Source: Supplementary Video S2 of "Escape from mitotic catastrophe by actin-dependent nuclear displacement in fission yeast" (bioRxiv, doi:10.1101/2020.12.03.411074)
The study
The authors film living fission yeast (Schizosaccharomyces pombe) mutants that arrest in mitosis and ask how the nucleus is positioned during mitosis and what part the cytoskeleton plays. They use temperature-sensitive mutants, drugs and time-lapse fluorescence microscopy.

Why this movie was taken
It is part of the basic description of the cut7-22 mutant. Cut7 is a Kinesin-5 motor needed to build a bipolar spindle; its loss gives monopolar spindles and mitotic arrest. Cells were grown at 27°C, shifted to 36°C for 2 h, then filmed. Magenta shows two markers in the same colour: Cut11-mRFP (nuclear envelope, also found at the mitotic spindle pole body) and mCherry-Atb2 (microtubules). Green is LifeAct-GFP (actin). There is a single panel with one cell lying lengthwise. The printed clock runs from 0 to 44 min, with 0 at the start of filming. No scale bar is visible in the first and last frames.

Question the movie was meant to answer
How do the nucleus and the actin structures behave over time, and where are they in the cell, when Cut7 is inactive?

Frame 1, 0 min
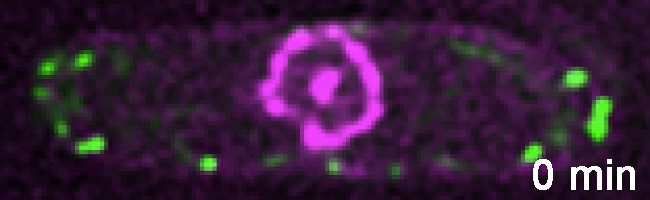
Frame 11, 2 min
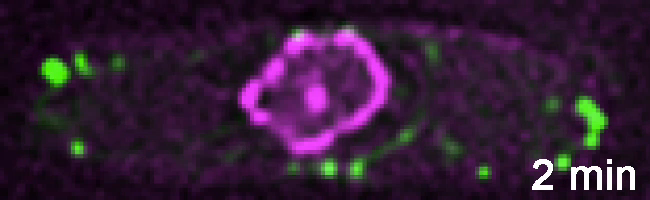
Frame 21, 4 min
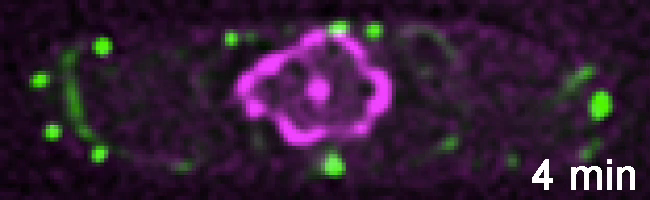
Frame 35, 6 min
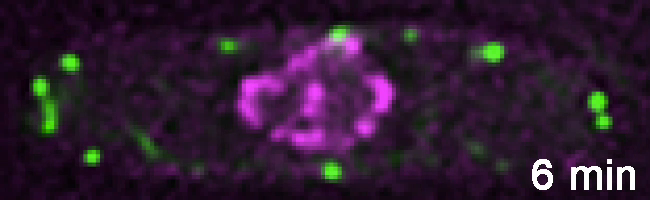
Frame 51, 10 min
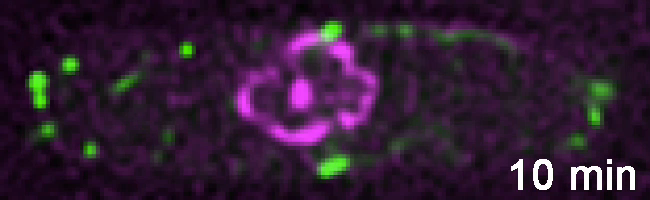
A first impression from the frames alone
The pole-containing body moves steadily away from the division plane while the rear envelope hardly retreats. Frames: the compact body starts almost in the plane of the ring spots. It moves toward the leading tip over about 0-19 min, by roughly a third of a nuclear length by eye, and ends at the leading envelope. After a small retreat at about 6-9 min, the rear face stays nearly fixed until 18 min. The notes describe the shift mainly as a change in the share of nuclear outline, and favour a push from behind. In this early phase the pole side seems to move first. Knowledge: mitotic poles sit in the envelope, and chromosomes usually gather near a monopolar spindle's poles. Inference: the early offset may come from pole movement or nuclear rolling, with rear pushing important only later (28-33 min). It would also orient poles, and perhaps chromatin, away from the septum.

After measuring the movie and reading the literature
Spindle pole drifts as stuck nucleus stretches
In a yeast cell stuck in mitosis, the bright spindle-pole spot moves about one micrometre away from the division plane while the back of the nucleus shifts little, but the front of the nucleus moves just as far, so the pole does not lead; the paper's own kymograph of this cell already shows this.

Not testable here: whether the nucleus stretches or rolls (needs 3D and a separate pole marker), and what force acts. What follows is geometry in single cells.

In cut7-22 cells the poles fail to separate and the monopolar spindle is seen as a bright body. The first reader proposed that this body moves off first and may draw the nucleus from the division plane before anything pushes behind.

The motion is real in the one cell filmed. Among 45 true time points, over 0-19 min the body moves from 319 to 280 px, about 1.1 µm by my scale from Fig 1C, while the ring is still and the rear envelope shifts from 386 to 378 px. The rear is not wholly fixed: it retreats 18 px at 5-9 min, then holds.

What was missed is the front. The leading envelope moves 250 to 212 px and its distance to the body is unchanged. At 0-5 min it moves -20 px against -4 for the body. The body ends at a notch behind a front lobe, not at the leading tip.

Across movies, the body-to-front gap is constant in 4 of 4 usable cells without latrunculin and the body-to-rear gap widens in 4 of 4. One of these is S3, whose nucleus stays central and is cut, so the pattern is not tied to displacement. Evidence against my stretch reading: in S4 the rear retreats too, and its steps correlate with the body's (r=0.48, uncorrected); the front moves first in only 2 of 4 cells; projected area rises by roughly 10% in this cell; rolling is not excluded. With latrunculin (S5) the body stays put, but the face tracks fail, so absence of stretching there is not shown.

A leading pole is unlikely as the general cause. In S4 the pole starts on the side away from which the nucleus goes; in S9 it lies on the trailing side near the ring. In the authors' β-tubulin mutant about half of 33 cells still displace nuclei, and none of 38 with latrunculin.

The paper already plots this: the Fig 1C kymograph of this same cell shows leading envelope and pole rising in parallel over a nearly flat rear line. The text I read treats only the nuclear centre and favours actin-cable pushing. All six figures were opened. The nearest paper opened is its published version, PMC7814194; only the gap measurements are added here.

Verdict: motion confirmed, 'pole first' not supported, data visible in the source figure.

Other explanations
1. Pole leads or pulls the nucleus (first reader), 0.08. For: body moves while the rear is fixed at 9-18 min; in S10 the body moves 8 px in 0-5 min with the leading face still. Against: gap to the leading face constant in 4 of 4 cells; no step correlation in S2; the same body motion in the non-displaced S3; in S4 the pole starts on the side away from the final displacement (body 325 vs centroid 301 px), and in S9 it lies near the ring plane on the trailing side by eye at 24 min. β-tubulin mutant nda3-1828 nuclei are displaced in about half of cells (n=33) and none of 38 with LatA (Fig S1D), so a microtubule-driven pole is not required for displacement, although it could still contribute in cut7.

2. Rolling, tilt or depth change, 0.20. For: the body lies inside the outline in projection and its y changes 84 -> 108 -> 79 px; hull area changes. Against: rolling alone should bring the body nearer the leading face; it does not. Untestable in 2D.

3. Monopolar-spindle microtubules push the front lobe, 0.10. For: a clear tether at 24-30 min. Against in the early phase: push-back should move the pole rearward, but it advances.

4. Drift or tracking artefact, 0.02. Ring stationary; two trackers agree.

Other or mixed: 0.05.

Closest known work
Nearest: PMC7814194 (opened by passages), the published version of the source. Same mutant and displacement; analysed by nuclear centre, with no discussion found of the pole relative to the two faces. What is left as new: only the measured gaps (pole-to-front constant, pole-to-rear widening; 4 cells), on motion already plotted.

PMC2953530 (opened by passages): actin-dependent nuclear ruffling and division in spindle-less mitosis. Same: actin-dependent mitotic nuclear deformation. Differs: microtubules depolymerised, SIN mutant, no early pole displacement.

PMC8015250 (opened by passages): actin-cable-dependent, microtubule-independent nuclear movement; cites microtubule-dependent pole oscillation and envelope deformation. Differs: towards growing tips in microtubule-depleted cells, not cut7 arrest.

PMC1993828 (abstract only): nuclear shape in closed mitosis.

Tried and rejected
1. Body moving ahead of the envelope: rejected, gap constant in 4 of 4 cells. 
2. Step cross-correlation: S2 uninformative; S4 gave body-rear r=0.48, p=0.04 and body-leading r=-0.47, p=0.04; no other pair reached p<0.05 (12 tests, uncorrected). The S4 value, if real, speaks for pole and rear moving together, against a held rear. 
3. Pole side predicting direction: some figure panels suggest it; S4 and S9 contradict it; not counted. 
4. Drift: ring stationary; cell-end estimate too noisy to use. 
5. S9 body track (jump at 16-18 min) and S5 faces after about 15 min discarded. 
6. Constant projected area: withdrawn, hull area rises by roughly 10%.

